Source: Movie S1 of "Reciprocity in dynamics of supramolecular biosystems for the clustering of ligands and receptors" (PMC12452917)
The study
The authors ask how the mobility of ligands on synthetic supramolecular polymers and of receptors in a model cell membrane affects multivalent binding. The system is cell-free: fibers self-assembled from benzene-1,3,5-tricarboxamide (BTA) monomers are placed over a supported lipid bilayer (SLB) of the fluid lipid DOPC. Some monomers carry a ligand; some lipids carry a receptor.

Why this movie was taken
It belongs to the experiments using DNA base pairing of different lengths as the ligand-receptor pair. Here the receptor is a short biotinylated DNA (DNA3), linked through streptavidin to biotinylated lipid; fibers carry the complementary DNA. It is a two-channel TIRF microscopy time-lapse, which mainly lights up what is close to the surface. Green is BTA-Cy3 (fiber); red is the receptor; overlap looks yellow-orange. The matching figure gives 0.1 mol% receptor, 1% BTA-DNA, 5% BTA-Cy3, 2.5 µM total BTA and a 2 µm scale bar, presumably the same here. Single panel; no clock is printed and the frame interval is not stated.

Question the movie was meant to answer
How do fiber and receptor signals at the bilayer change over time when fibers meet it?

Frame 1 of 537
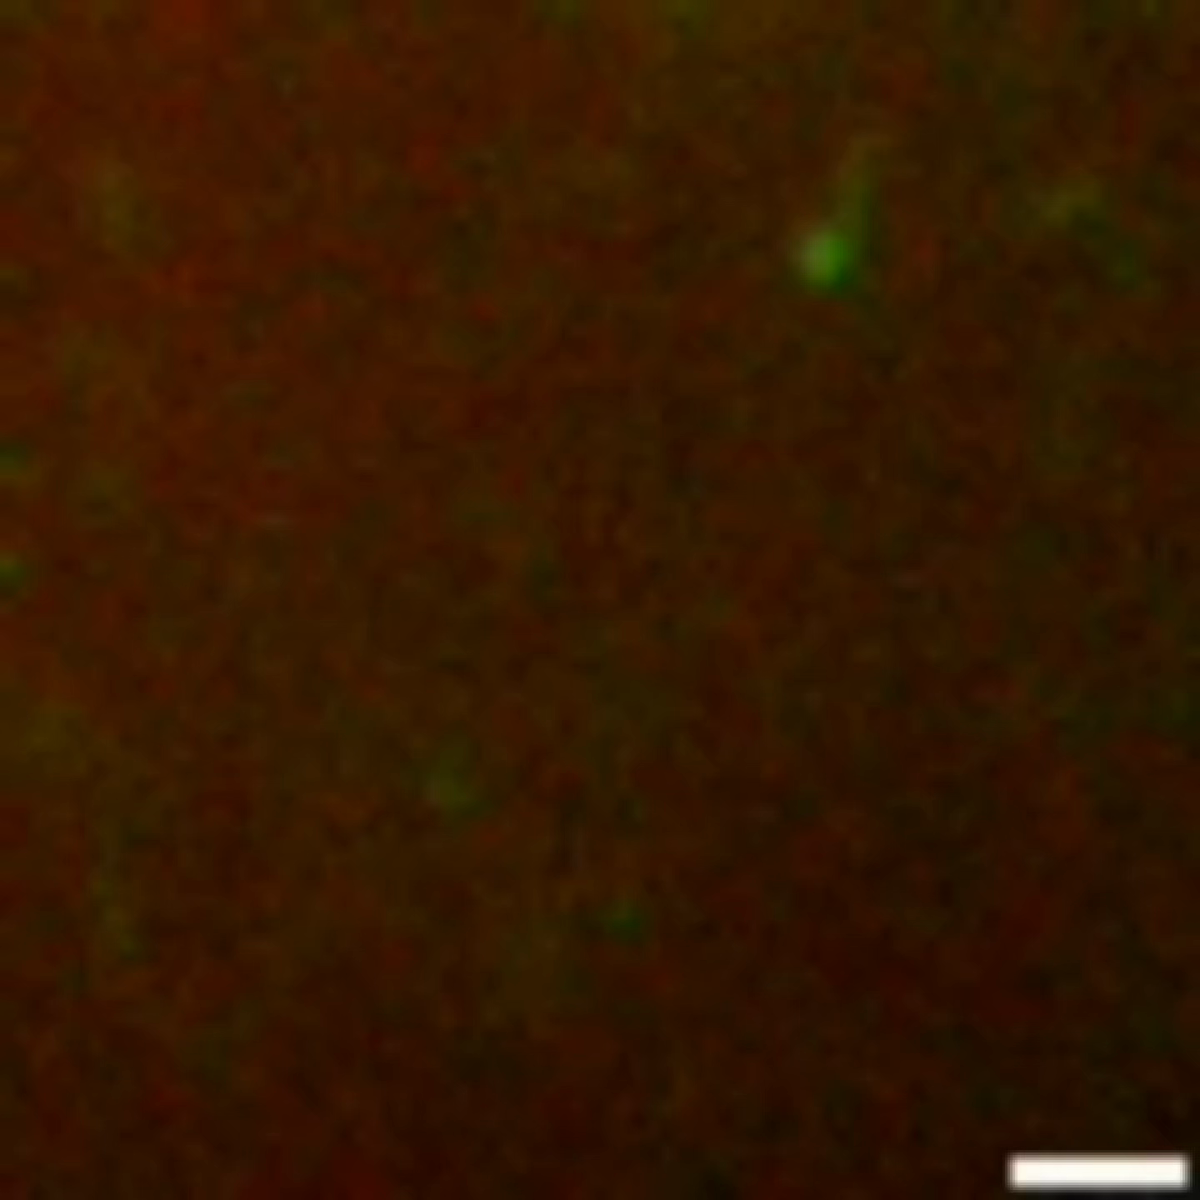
The receptors are still spread through the bilayer, and almost no fiber has settled on it. The membrane is a fluid DOPC bilayer in which about one lipid in a thousand, if the figure's conditions apply, carries biotin, streptavidin and a short DNA3 strand that can drift sideways with its lipid. Above it are BTA fibers, stacks of monomers held together by hydrogen bonds and hydrophobic packing, with about 1% of monomers bearing the complementary strand. Each short duplex should be weak and reversible, but a fiber held by many at once can stay bound. Because receptors diffuse, and monomers in such polymers can also move or exchange, both partners could gather at a contact and strengthen it. The experiment tests whether they do: binding alone would bring Cy3 to the surface, whereas recruitment should also concentrate receptor beneath the fiber.

Here the receptor signal is diffuse and grainy, with no lines or clusters; its broad gradient is probably uneven illumination. BTA-Cy3 shows one compact spot with a faint tail, perhaps a fiber touching by one end while the rest lies higher in the evanescent field, or a small aggregate. Receptor is not visibly enriched there, so one frame cannot separate a DNA-bound fiber from a passing one. The other faint Cy3 patches are probably fibers in solution near the membrane.

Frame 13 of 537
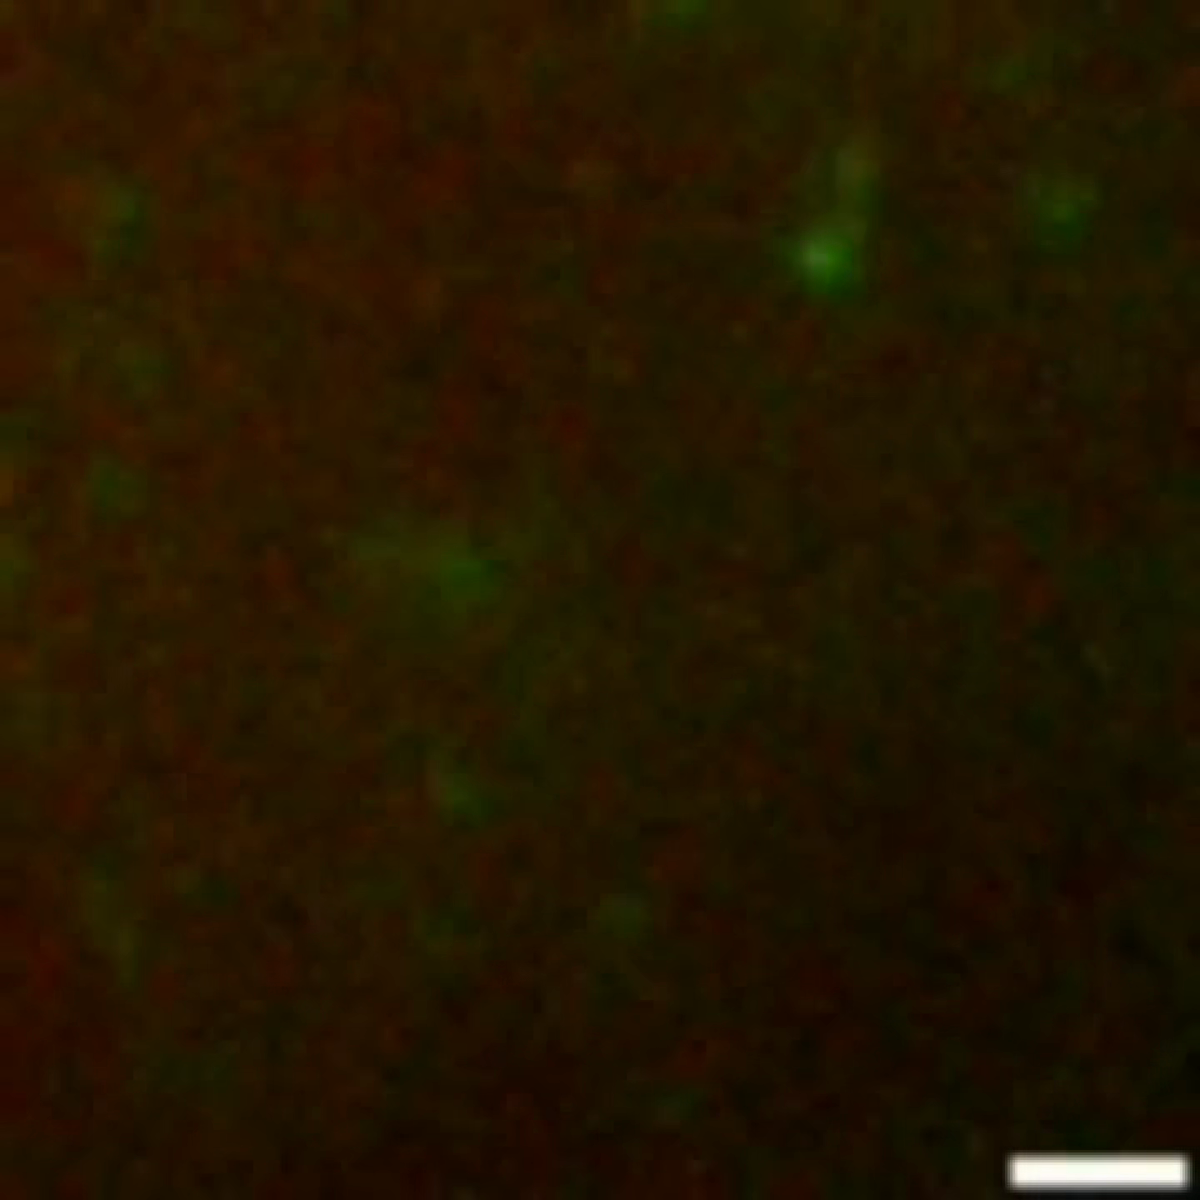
A new fiber has probably come within reach of the membrane without yet lying down on it. A broad Cy3 haze appears left of centre late in the interval, and it keeps changing shape and brightness. This fits a fiber, or a loose cluster, still moving in and out of the evanescent field, with few or no duplexes holding it.

The compact fiber spot stays in place while its faint tail shifts slightly, supporting attachment at one end. Several fainter patches also recur at the same sites, so my earlier reading of them as fibers in solution looks wrong; most are probably small fibers or aggregates held at the surface. DNA pairing could hold them, but so could sticking to bilayer defects, and no receptor is visibly enriched beneath any of them. The receptor layer dims across the whole field, more likely from photobleaching than from receptors being drawn to fibers, which should create local bright spots.

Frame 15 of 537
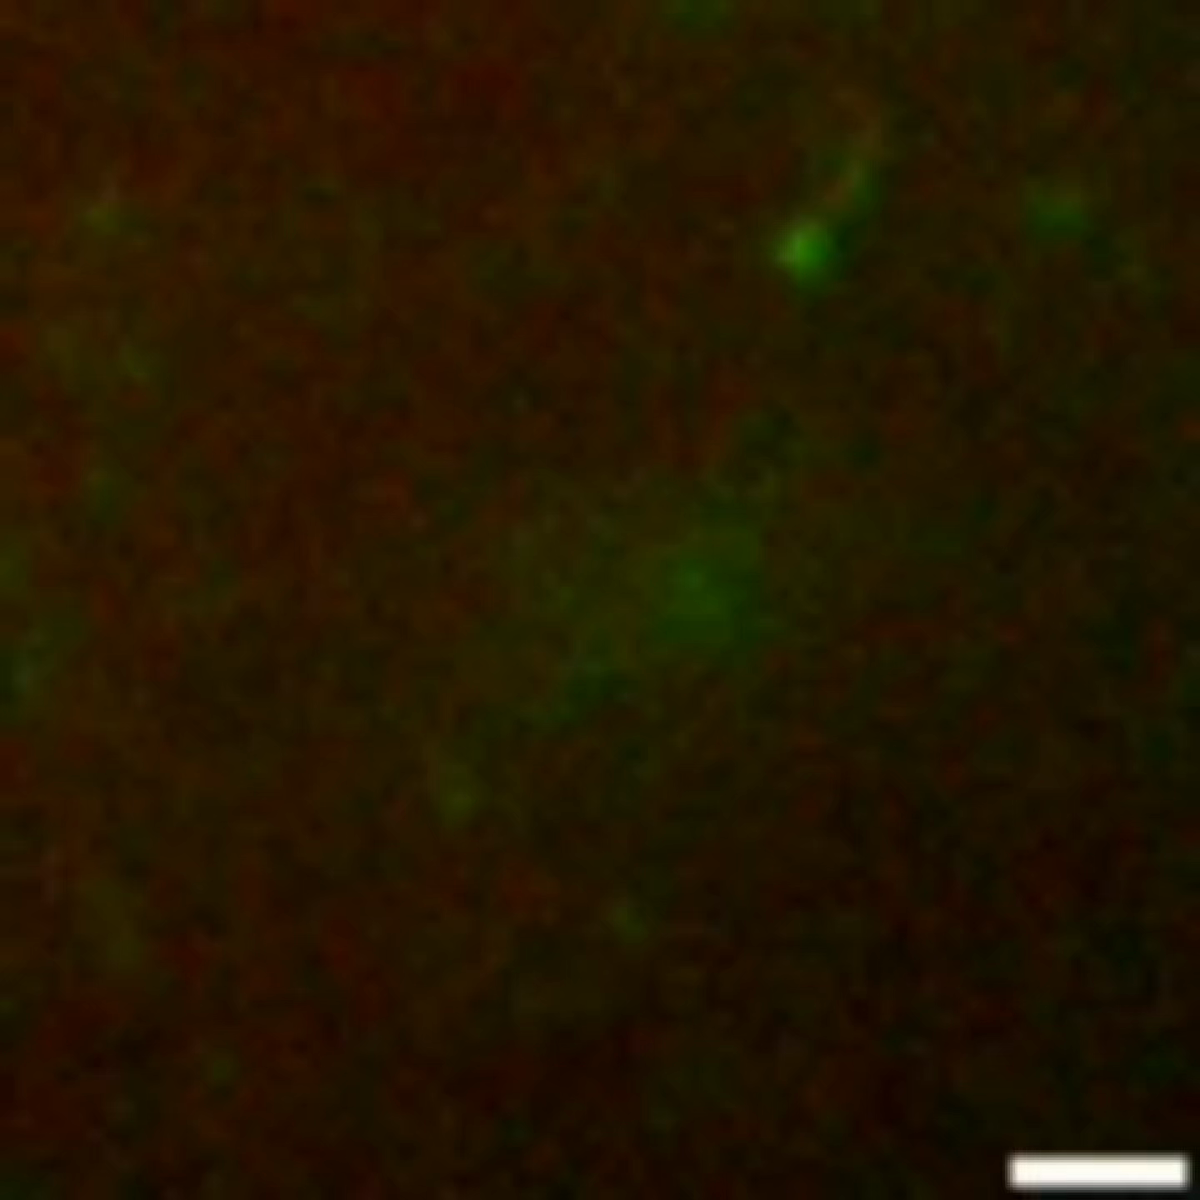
The unattached fiber, or loose cluster, still seems to be wandering above the bilayer rather than binding. Its Cy3 haze nearly vanishes, then returns broader with its brightest part about 2.7 µm away, near the centre, if the scale bar is 2 µm. One object drifting and tumbling through the evanescent field could do this, as could one leaving and another arriving. Either way, too few duplexes have formed to hold it: a multivalently bound fiber should stay put and sharpen into a line as more of its length reaches the membrane. The receptor layer beneath the haze stays grainy and unclustered.

The compact fiber spot, by contrast, holds its place while its tail tilts and becomes slightly more distinct, consistent with one fixed end and a mobile remainder. The tail has a trace of receptor signal, but it is barely above the grain, so recruitment there remains only a possibility.

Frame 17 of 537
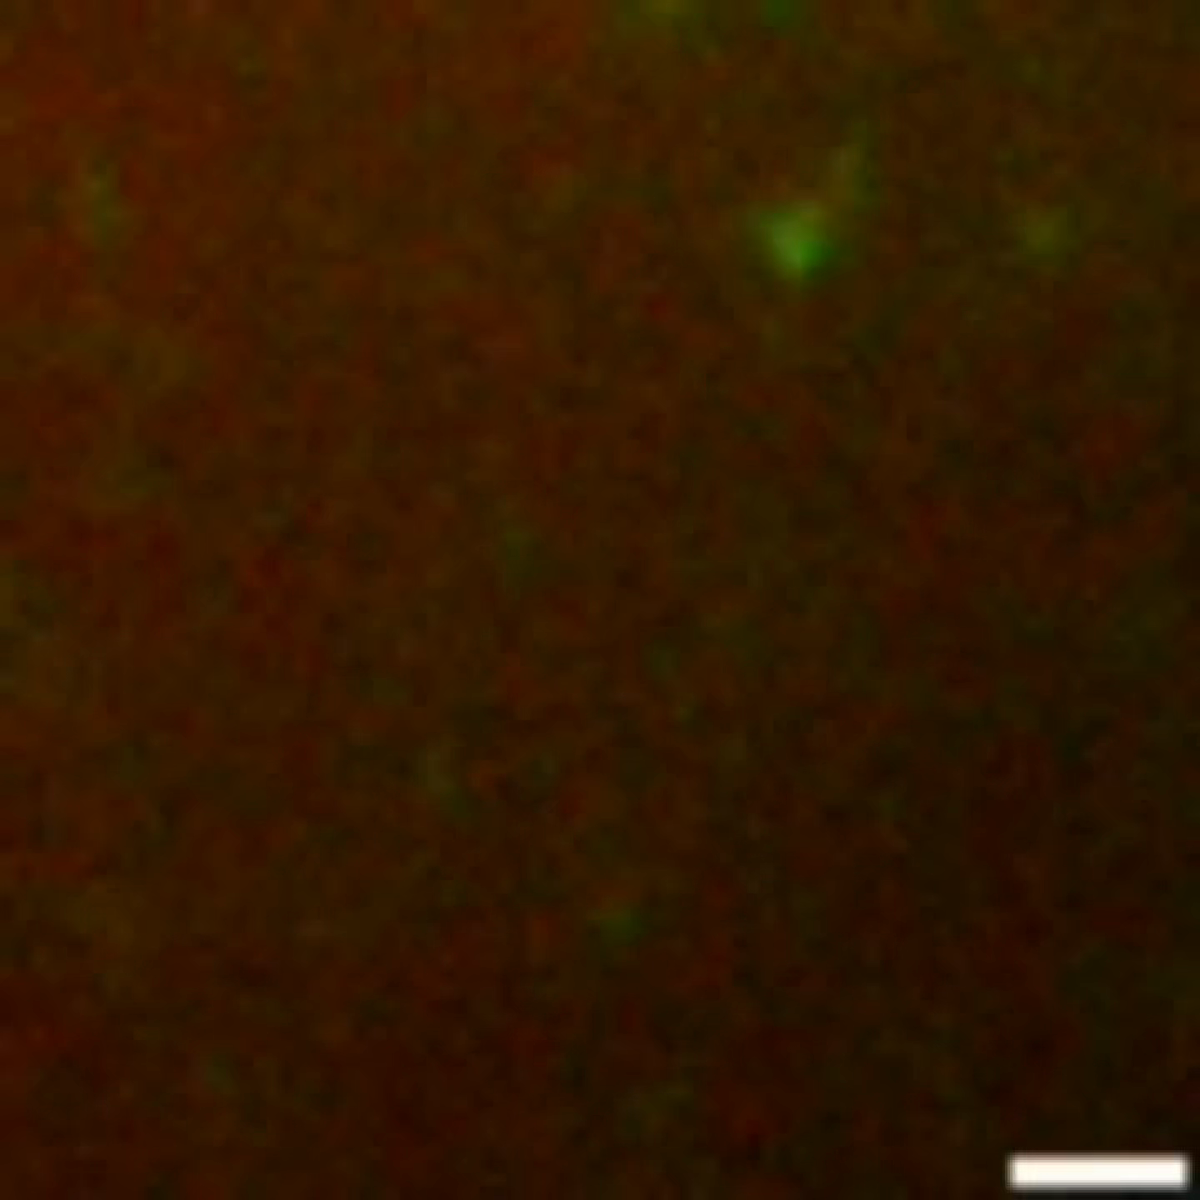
The wandering fiber, or loose cluster, is no longer near the membrane and has left no line or receptor cluster behind. That fits an encounter in which too few DNA3 duplexes formed to hold it, if any did; pairing this short probably needs many simultaneous contacts to last. How quickly it left is uncertain, because the haze vanishes in a single step that probably hides a pause in recording, and the last view looks like a repeat of the one before.

In that step the receptor signal returns across the whole field to about its starting level, with the same uneven profile. Bleached dye cannot recover, but receptors in a fluid bilayer can: during a dark pause, unbleached receptors would diffuse in from outside the lit area. Fluorescent lipids in supported DOPC bilayers refill bleached spots this way (PMC5449062). This supports both photobleaching as the cause of the earlier fading and a receptor layer that is still mobile, although a change in focus or illumination could contribute.

The compact fiber spot keeps its place to within a few tenths of a micrometre, so its attachment survives. It looks broader and its tail fainter, perhaps from refocusing, and no distinct receptor patch forms beneath it.

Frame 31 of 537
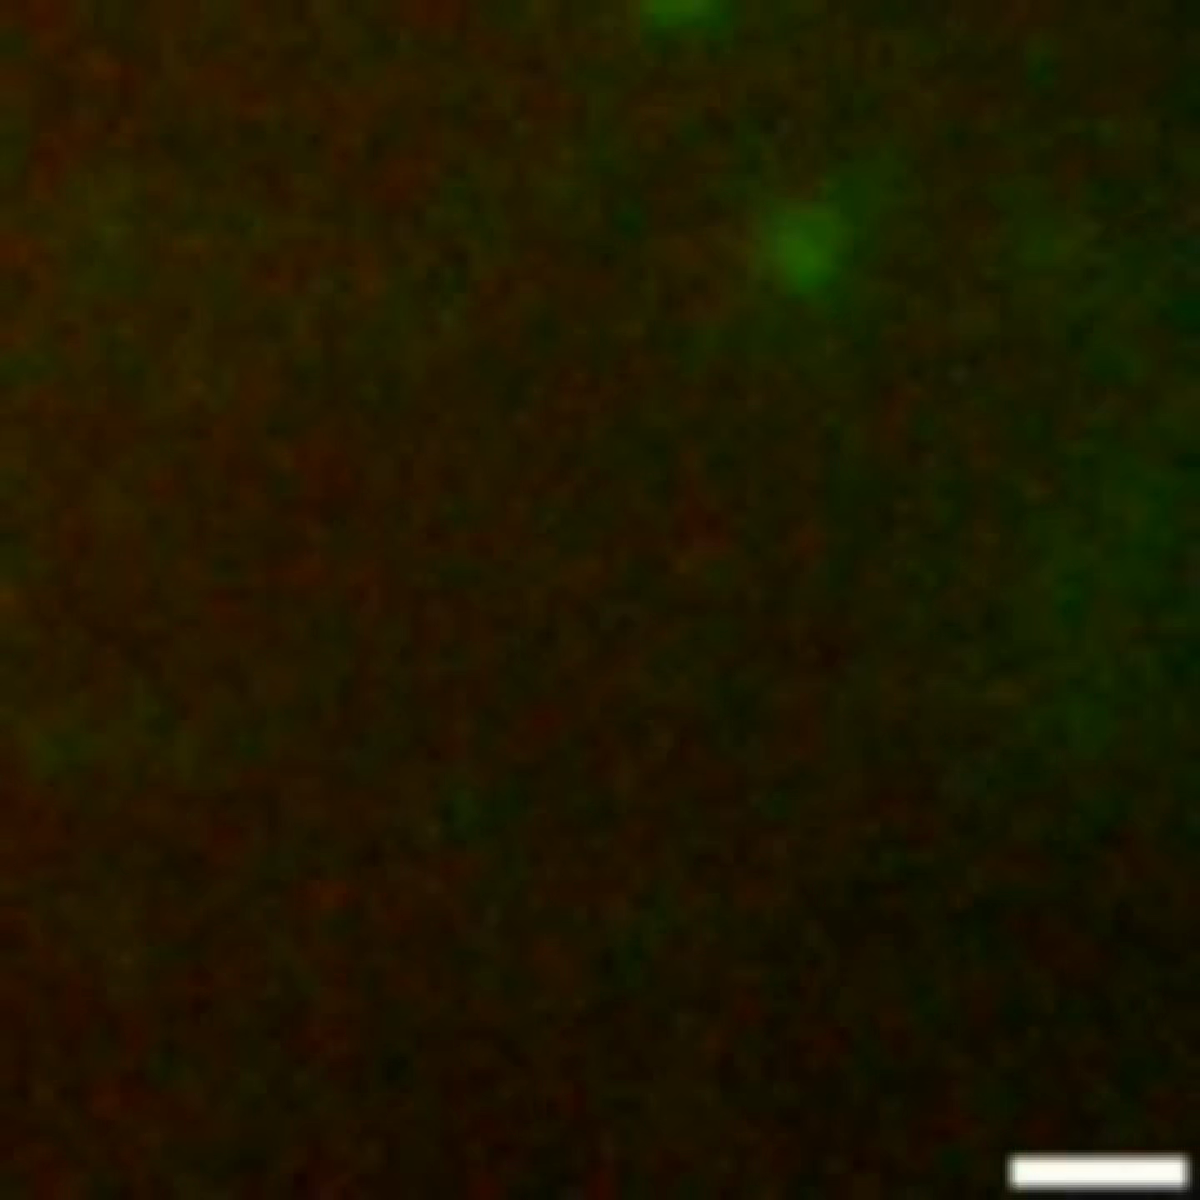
Fibers keep exploring the space above the bilayer without spreading along it. Late in the interval a weak Cy3 patch appears below the compact fiber spot, then a much broader haze occupies the right edge and persists into this frame. These could be one fiber or loose cluster drifting through the evanescent field, or separate arrivals. The haze has not sharpened into a line and no receptor gathers beneath it, so multivalent capture is still unsupported.

The compact fiber spot stays attached, and its tail remained distinct for most of the interval, so my suggestion that it had lifted or folded back looks unlikely. Its final blurring coincides with the loss of the fainter patches, pointing to defocus rather than to many fibers detaching together. A slight field shift may also explain the brighter spot at the top edge.

Receptor signal falls gradually everywhere without local enrichment, probably from bleaching, with defocus adding to it at the end.

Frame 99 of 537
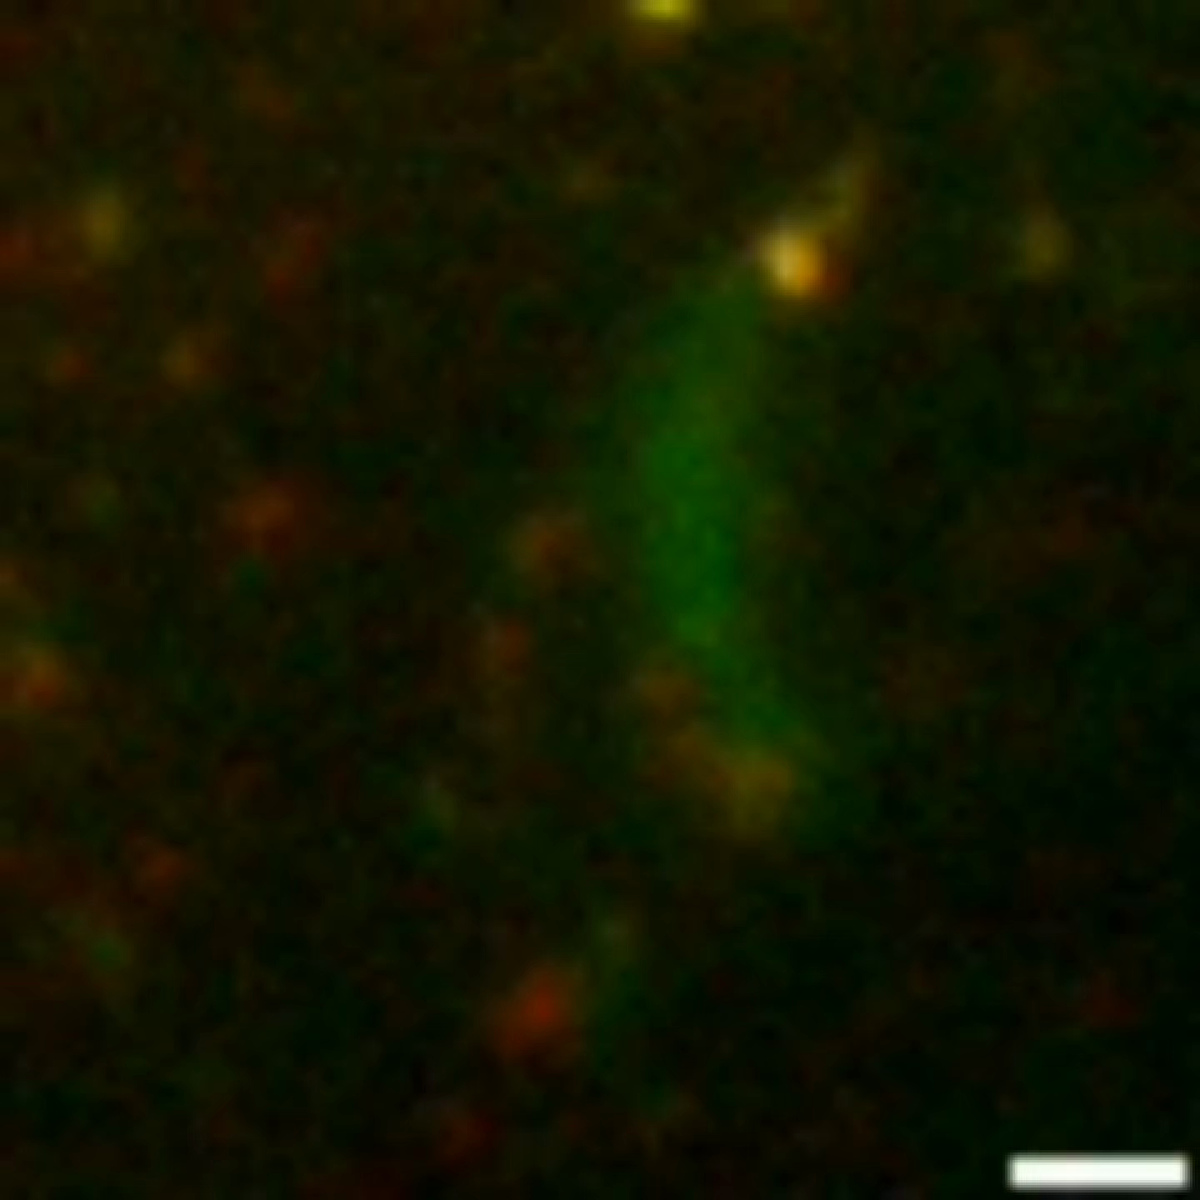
A long fiber has come down beside the membrane but is not yet held along its length. Its Cy3 haze moves inward from the right edge, sharpens into a roughly 4 µm line touching the compact fiber spot, then partly disappears and returns as a blurred arc. This fits brief contact followed by lifting and swinging. The line gathers no visible receptor, so few duplexes probably formed along it. The arc's far end now overlaps a receptor patch, a possible first tether. That patch was already there before the end arrived, and similar ones lie nearby, so the fiber may be meeting a receptor cluster rather than making one.

The compact fiber spot becomes strongly receptor-rich: its receptor signal rises about fourfold in a smooth climb while its Cy3 changes by only about a quarter. Bleaching cannot do this and refocusing should have brightened both, so receptor really accumulates there, which makes DNA-mediated recruitment much likelier than in my earlier notes. Other small Cy3 patches gain receptor too as the diffuse layer fades. Receptor also gathers at spots with little Cy3, however, so sparsely labelled fibers, receptor aggregates or bilayer defects must explain part of the clustering.

